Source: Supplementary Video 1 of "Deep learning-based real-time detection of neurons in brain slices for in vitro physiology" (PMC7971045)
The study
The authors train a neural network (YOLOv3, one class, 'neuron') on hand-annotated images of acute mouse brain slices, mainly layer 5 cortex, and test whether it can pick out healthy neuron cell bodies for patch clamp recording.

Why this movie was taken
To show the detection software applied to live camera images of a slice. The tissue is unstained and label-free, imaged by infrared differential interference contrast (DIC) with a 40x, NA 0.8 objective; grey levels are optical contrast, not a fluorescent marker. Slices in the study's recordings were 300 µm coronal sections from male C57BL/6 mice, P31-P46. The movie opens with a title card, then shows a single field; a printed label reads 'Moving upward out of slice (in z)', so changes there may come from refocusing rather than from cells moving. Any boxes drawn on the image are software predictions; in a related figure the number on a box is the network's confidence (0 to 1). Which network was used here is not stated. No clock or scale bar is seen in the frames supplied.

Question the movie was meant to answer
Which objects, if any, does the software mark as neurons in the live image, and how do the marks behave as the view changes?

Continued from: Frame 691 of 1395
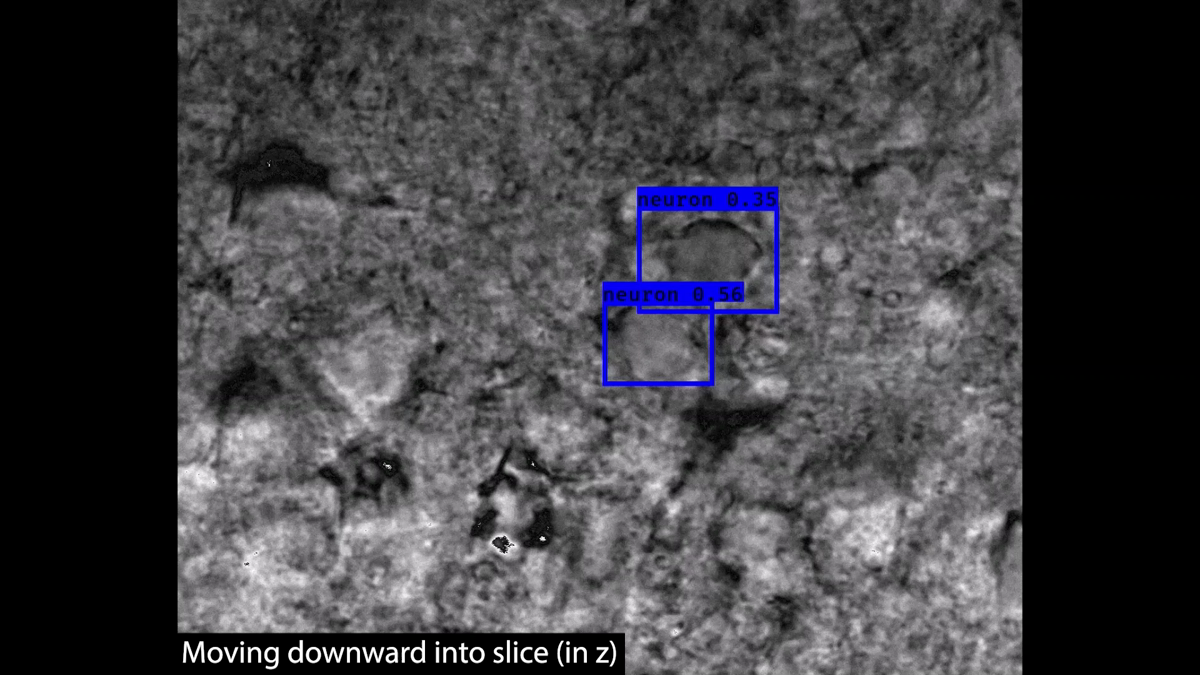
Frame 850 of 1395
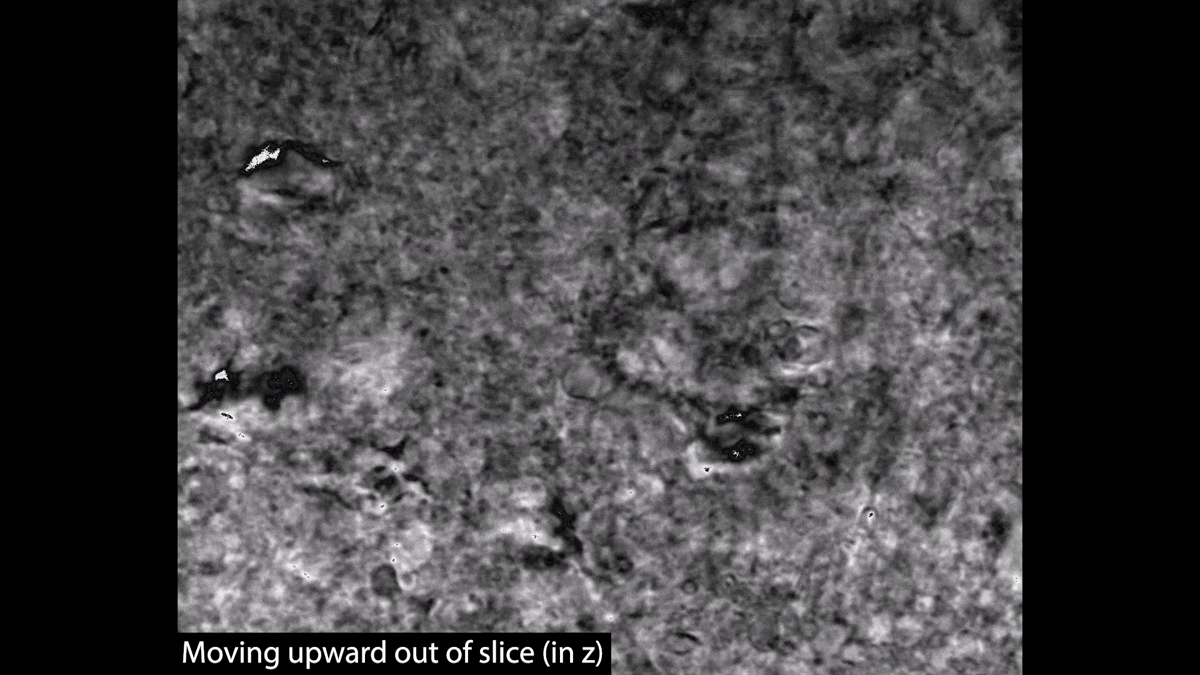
The neurons again hold position while focus travels down through their bodies and back out, and the views on the way up closely match those on the way down, so their changing outlines come from optical sectioning. The triangular soma, unmarked when shallow, is boxed at 0.50, dips to 0.39, then climbs to 0.84 as its interior smooths and its bright, tapered border sharpens. This strengthens the pyramidal reading, the taper probably being the base of a dendrite. Deeper, it broadens and falls to about 0.4, then loses its box between nearly identical views, a score near threshold rather than a failing cell; it returns at 0.78 once focus rises.

The two neighbouring somata, the lower reaching 0.80, lose their boxes on the way down. A deeper pale, round soma gains one: it is the upper soma of the first field, with the elongated smooth cell again beside it. At a matching depth it scores 0.39 here against 0.56 before, in a dimmer image, so the score is not a fixed property of the cell. Near the clustered dark bodies, a pale, angular profile is boxed at 0.37 shortly before several thin dark processes sharpen around it. It is probably a damaged neuron with remnant dendrites, though glia remain possible, so that box may be a false positive.

On the way up, the lower and then the upper neighbour are boxed again and the thin-walled sphere returns. Focus then reaches the injured layer, where nothing is marked.

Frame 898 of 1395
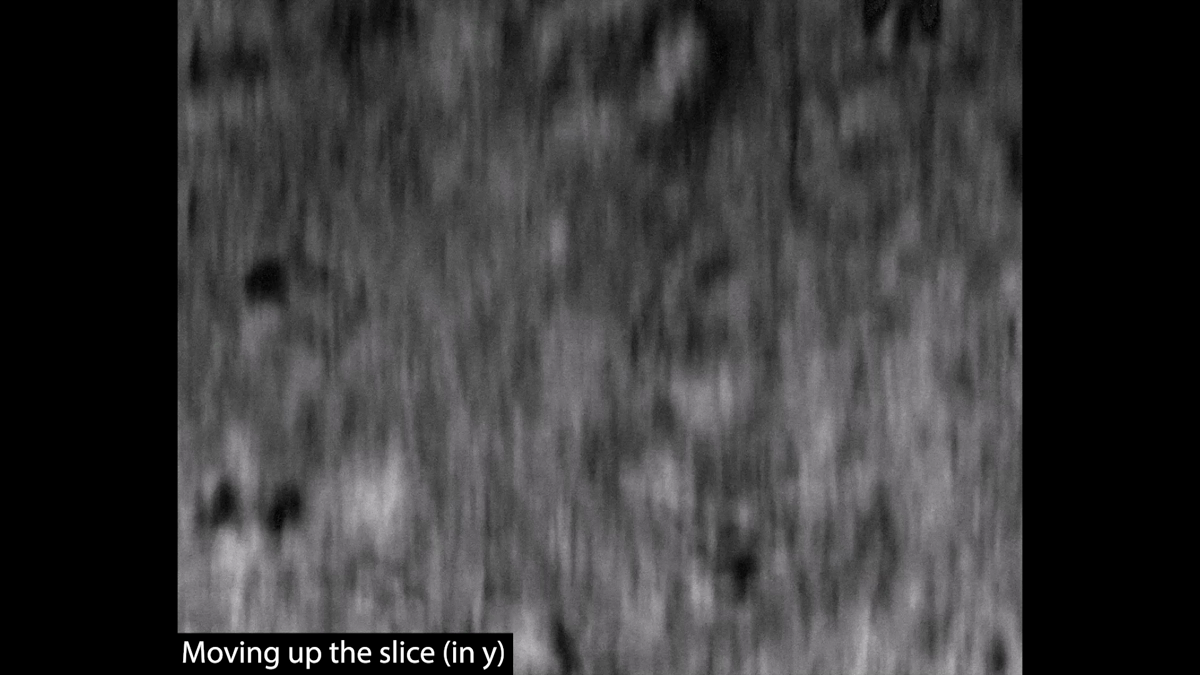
The injured surface layer first holds completely still, then is carried sideways as one sheet. For the opening part of the interval the dark bodies, the thin-walled sphere and the neuropil keep their form, even after the label changes to "Moving up the slice (in y)", so no swelling, blebbing or shrinkage is visible over this short pause. Once the stage moves, the curved dark profile, the paired bodies and the compact tapering body all shift by the same amount, which rules out independent cell movement.

The curved body's thin arm and the bridge between the paired bodies fade because travel smears thin structures running across it. Neither is a process retracting or a cell splitting. Bulky, strongly refracting bodies outlast fine neuropil for the same reason.

Fresh tissue enters with more dark bodies and a pale patch flanked by shadow, perhaps a soma's cap, though blur leaves this open. Nothing is boxed, as expected while soma borders are out of focus or smeared.

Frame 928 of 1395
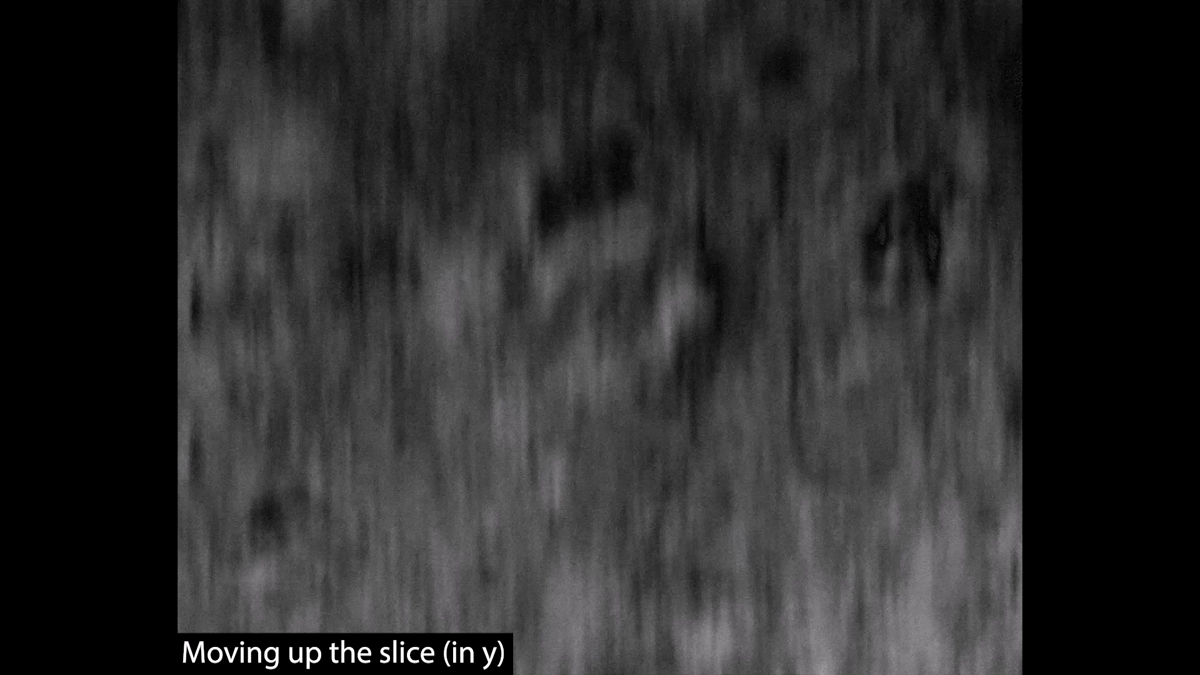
The injured surface layer is still being carried sideways as one sheet, in uneven steps, so the neurons show no response of their own. The paired dark bodies leave the field, and the remaining dark body and the pale, shadow-flanked patch keep nearly the same spacing. As that dark body pales, a short side arm shows again, which fits changing blur or focus better than regrowth or recovery.

Fresh tissue brings in a broad, elongated dark body and, in full, a lobed one beside it. These are probably more shrunken cells, though vessel fragments remain possible, so cutting damage extends here too. The thin outlines within the lobed body are probably contrast clipping, not membranes. A faint, large U-shaped border encloses smoother tissue nearby, perhaps a soma or swollen cell, its straight side exaggerated by smear.

The overall dimming probably reflects uneven illumination or surface tilt. Nothing is boxed, which during travel says little about whether intact neurons lie below.

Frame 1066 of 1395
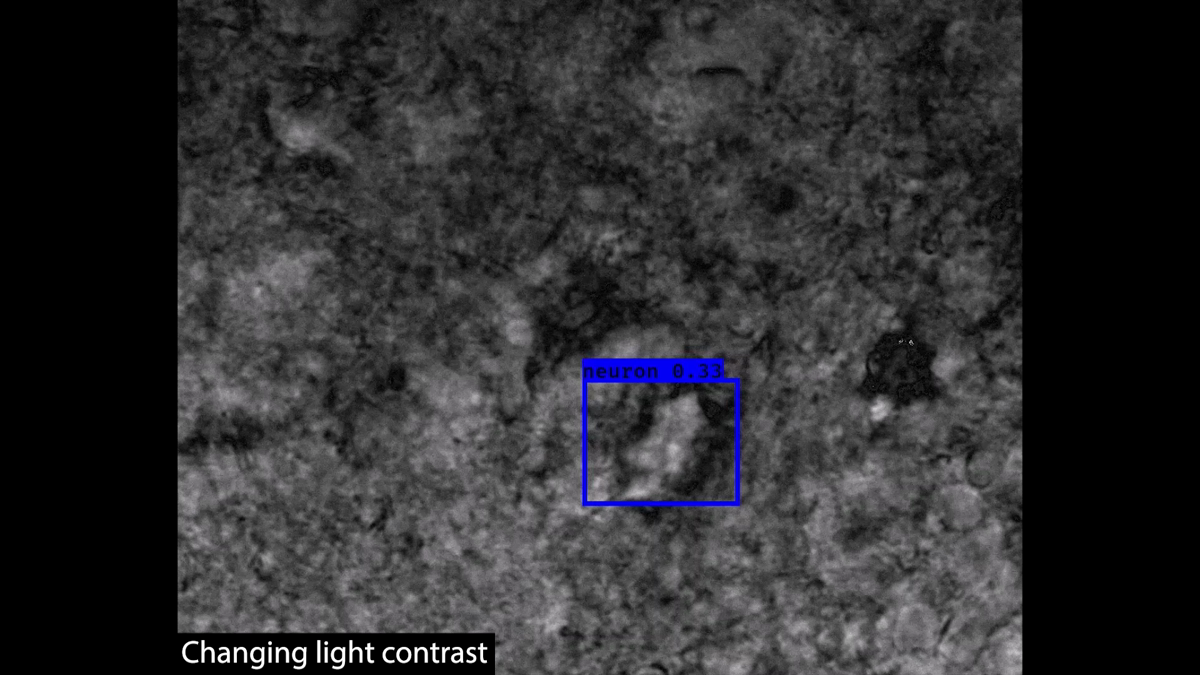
The neurons and injured cells hold their places once the stage stops. The broad dark body resolves into a hard-edged triangle drawn out into fine processes at its corners, which strengthens the reading of a shrunken pyramidal neuron. Near it, a dark smudge proves to be the centre of a round, pale-rimmed profile, perhaps a swollen cell with a prominent nucleus. Neither is boxed.

Focus then shifts, probably downward, while the compact lobed body stays in register. The triangle and the ringed profile blur, and the pale, shadow-flanked patch becomes an elongated, bright body with a dark border, boxed at 0.44. It is probably a soma just under the damage, but its uneven interior suggests a cap or an injured cell, so this could be a false positive.

Under the label "Changing light contrast", the score wanders between 0.31 and 0.43 and the box drops out once and comes back, although brightness, focus and the cell's shape all hold steady. Only at the very end does the field brighten, by about a quarter, with the score at 0.33. The wavering therefore reflects a candidate close to the threshold, and neither declining health nor the light explains most of it.

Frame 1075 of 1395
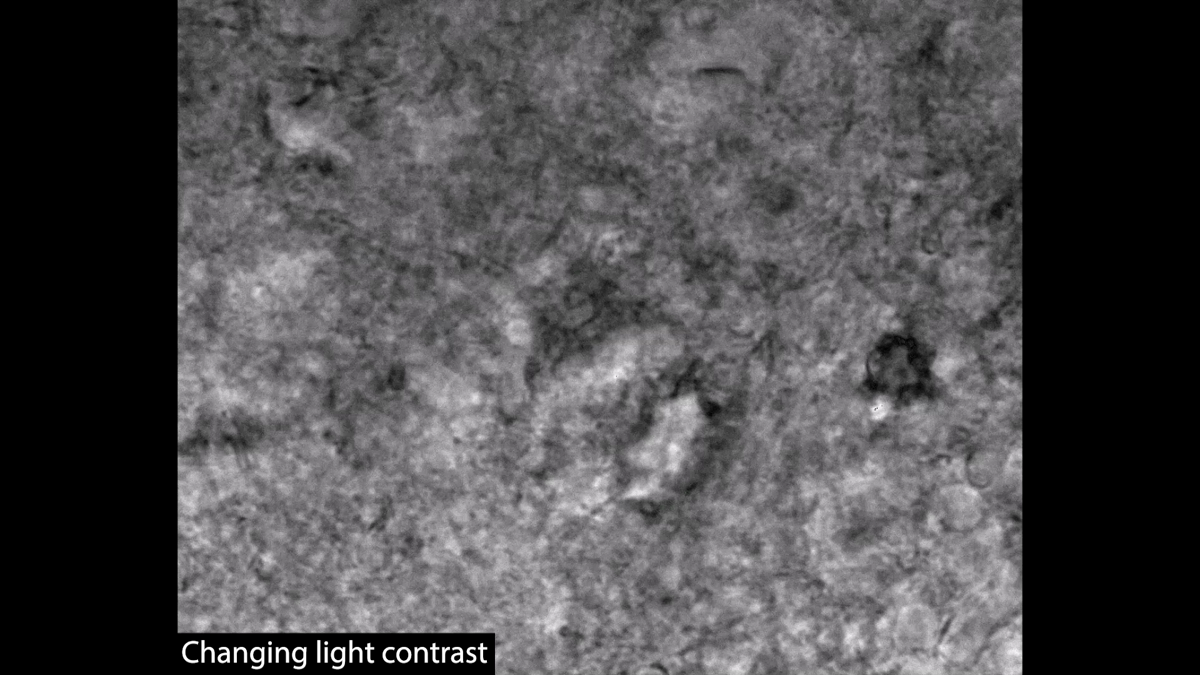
The cells stay as they were while the light level changes: the boxed soma, the compact dark body and the surrounding neuropil keep their places and outlines as the whole field brightens together by about 70%. Swelling or death would alter individual cells rather than lift every structure at once, so this is illumination or camera gain. Because the background rises more than the relief, the fine structure loses about two fifths of its contrast relative to it.

The elongated pale soma loses its box although its bright interior and dark upper border remain clear. Its score was only 0.33, and it had already dropped out once under steady light, so lower relative contrast may have tipped it below threshold but ordinary flicker could do the same; this says nothing about viability. With the box gone, a second pale band shows beside it, across darker granular tissue. The two could be parts of one larger cell, neighbouring processes or a vessel wall, which keeps a false positive possible.

The compact dark body now shows a paler centre inside a dark rim, and its thin internal outlines have gone, supporting clipping rather than membranes. It is probably still a condensed, injured cell, and remains unmarked.

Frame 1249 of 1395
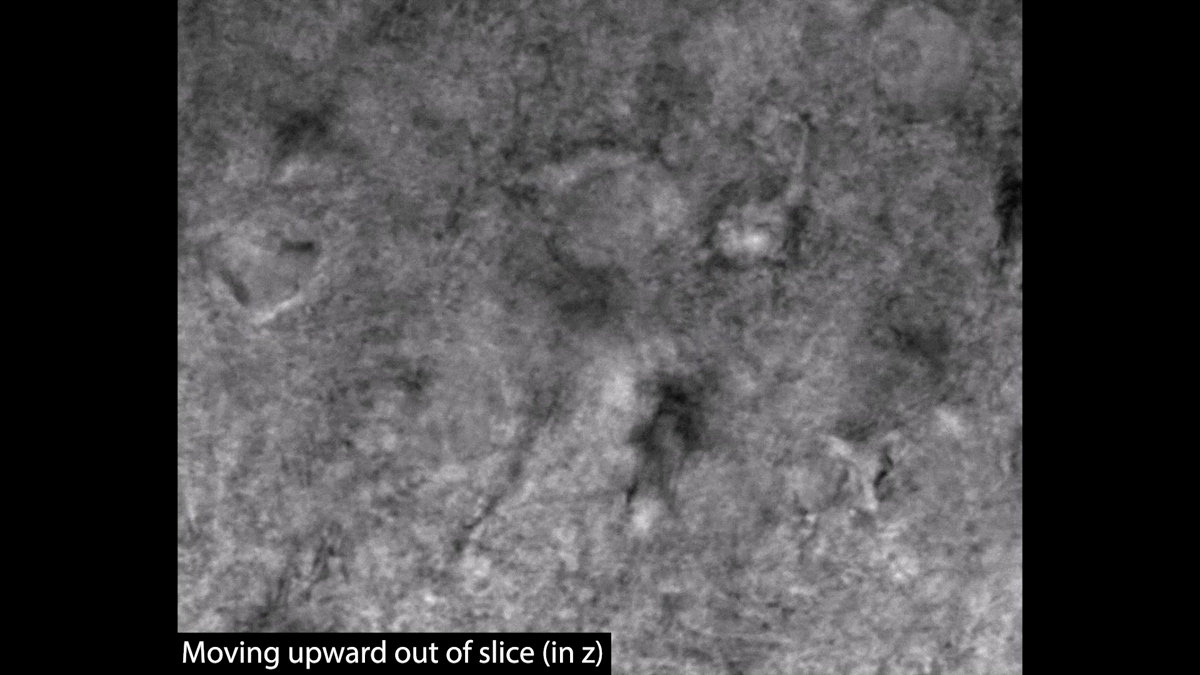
The neurons held still under steady light at its new level, and focus then moved into a deeper layer of somata. The compact dark body blurs to a smudge and fades while smoother, rounder cells emerge, so the plane is descending despite the "upward" label, which came on early.

The elongated pale "soma" turns into a dark, angular mass with ragged processes before blurring. This favours an injured cell and makes its earlier box a likely false positive, though defocus can reverse DIC contrast. Right beside it, a smooth, rounded soma with a thin, definite border comes into focus and is boxed at 0.91, the strongest mark in this field, then falls to 0.49 and is lost as focus passes: intact-looking and injured cells touch here. A pale, triangular profile farther off is marked on and off at 0.33-0.42, perhaps a pyramidal soma.

Behind the angular mass, a large rounded soma gains a continuous soft border and is boxed at up to 0.40, then loses the box with its outline almost unchanged: a near-threshold score, not a failing cell. A pale disc with a small inner ring, perhaps a swollen cell showing its nucleus or nucleolus, stays unmarked. So does a bright body sending out a thin, straight process, perhaps a small neuron with its dendrite or a pericyte on a capillary. A slanting dark strand is probably a dendrite.

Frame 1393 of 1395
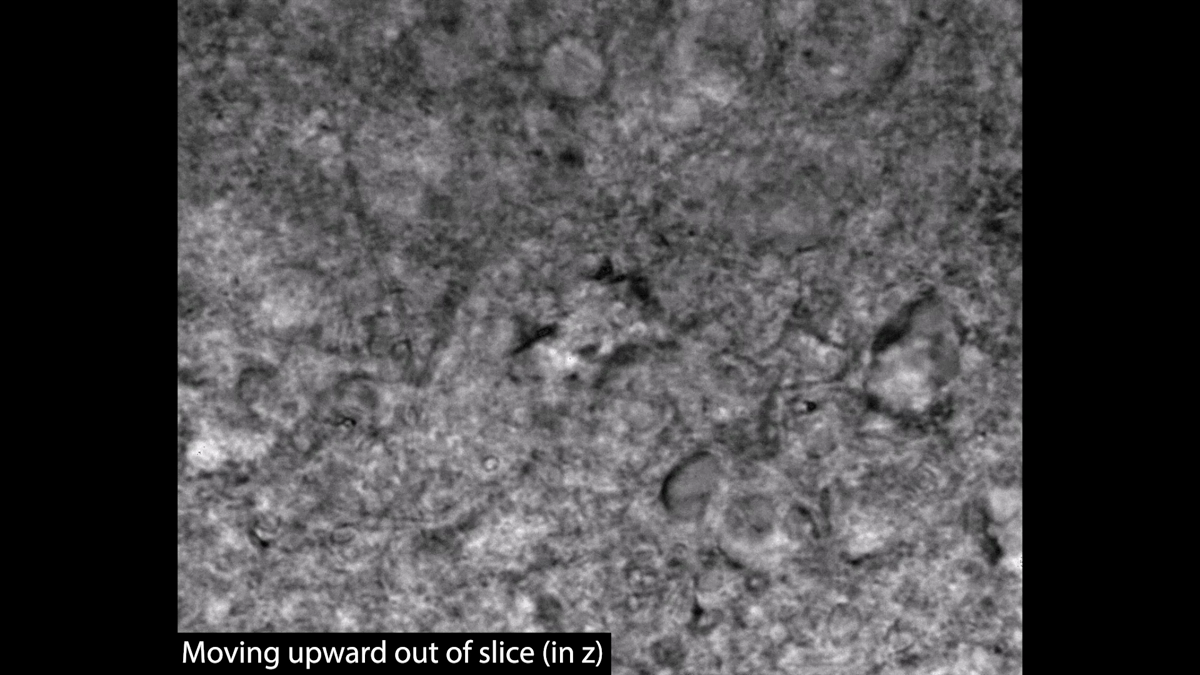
The neurons and injured cells stay in register while focus turns back and rises through the layers it has just crossed, now matching its label. It ends in sharp, granular neuropil dotted with small rings, probably blebs near the cut face, shallower than where this area was first seen.

The smooth soma with the thin, definite border is marked again, weakly at 0.35, then 0.88 and 0.74 before losing its box as focus leaves it. The pale triangular profile (0.38) and a large, faint, rounded soma between the two (0.39) are marked briefly. The dark, angular cell goes from a dark cap to a ragged rim around a pale centre, then to the elongated pale body boxed earlier, and vanishes. That is the descent in reverse, which ties the two looks to one cell and favours an injured cell over a healthy soma; this time it is not boxed in any of its forms. The hard-edged triangle and the ringed profile also return in their old places, unmarked.

The compact dark body sharpens from its smudge into a pale body with a heavy dark edge and thin processes on one side, probably a damaged neuron, though a glial cell is possible. Nearby, a smooth, crescent-edged profile and a round one with an inner ring, perhaps a swollen cell showing its nucleus, stay unmarked. The closing views barely change, so no swelling or shrinkage is visible.

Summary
This acute slice of mouse cortex holds surviving neurons just beneath a layer injured by cutting. A neuron that keeps its membrane and volume intact appears in label-free DIC as a smooth soma with a definite border, but only near focus. After the title card, focus entered the cut face (frame 163), passed angular dark bodies, probably shrunken cells, and sectioned several somata (247-334). They reappeared in the same places on the way up (472), which argues against rapid swelling or collapse. The stage then carried the injured layer sideways as one sheet (541-589) by about half a field. The second view (691-850) therefore shows some of the same cells again, including a probable pyramidal soma first cut off by the field edge, plus two new neighbouring somata. A third view, mostly fresh tissue reached after more travel (898-928), gave many injured-looking profiles and several candidate somata (1066-1393). There the light was raised (about 1066-1075), then focus went down, under an "upward" label that came on early, and back up past its starting depth. Nearly all visible change came from focus, stage or light. No cell clearly swelled, shrank or moved by itself, and no clock was visible.

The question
The movie answers this partly. The software marks mainly smooth, rounded or tapered somata with distinct borders, and usually leaves dark bodies, blebs and neuropil unmarked. Scores follow focus: the central soma reached 0.88, fell to 0.38 (frame 334), dropped out at depth, then returned at up to 0.94 (439). The triangular soma reached 0.84 (757), and a smooth soma touching a ragged dark cell reached 0.91 (1171) and, on the return, 0.88 (1264). No box appeared during either stage travel. Near threshold, boxes came and went with little change in the cell or the light (793, 1051, 1249). One soma seen at matching depth in two views scored 0.56 and then 0.39 (289, 766), so a score is not a fixed property of a cell. A box was lost when the light rose and relative contrast fell (1075), but the same box had flickered before that, so the movie does not isolate an effect of light. The elongated profile boxed at 0.44 (1018) and a pale profile with dark processes boxed at 0.37 (724-736) were probably false positives, and some smooth profiles were missed or marked on only one pass, such as the elongated cell (0.37 at 439). Without recordings or expert labels, accuracy and viability remain untested.

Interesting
1. Injured-looking and smooth somata lie intermingled near the cut, even side by side (frames 334, 691-850, 1171). In slices generally damage falls with depth: in neonatal mouse cortex, propidium-iodide-positive cells decrease exponentially from the surface (PMC11232372). Neurons at one depth may also differ in vulnerability, perhaps by how much dendrite they lost, although depth alone could explain the mixture. I am fairly sure of the mixture and unsure of the cause. Propidium iodide with dye-filled dendrites, scored against depth, would test this.

2. Some round profiles contain an inner ring or dark centre (955, 1249, 1393). They could be swollen cells showing a nucleus, as expected when ion pumping fails, or healthy somata cut through the nucleus. My confidence is low to moderate. Nuclear and viability dyes, patching and time-lapse at fixed focus could separate these.

3. Several dark or pale bodies carry thin, tapering processes (541, 742, 955, 1393). They may be condensed neurons keeping dendrite stumps, but glia, pericytes or torn capillaries are possible. My confidence is moderate for injury and low for identity. Staining the same slice for NeuN, MAP2, GFAP, Iba1, PDGFRβ and a vessel lectin, then matching cells to the DIC image, would identify them.

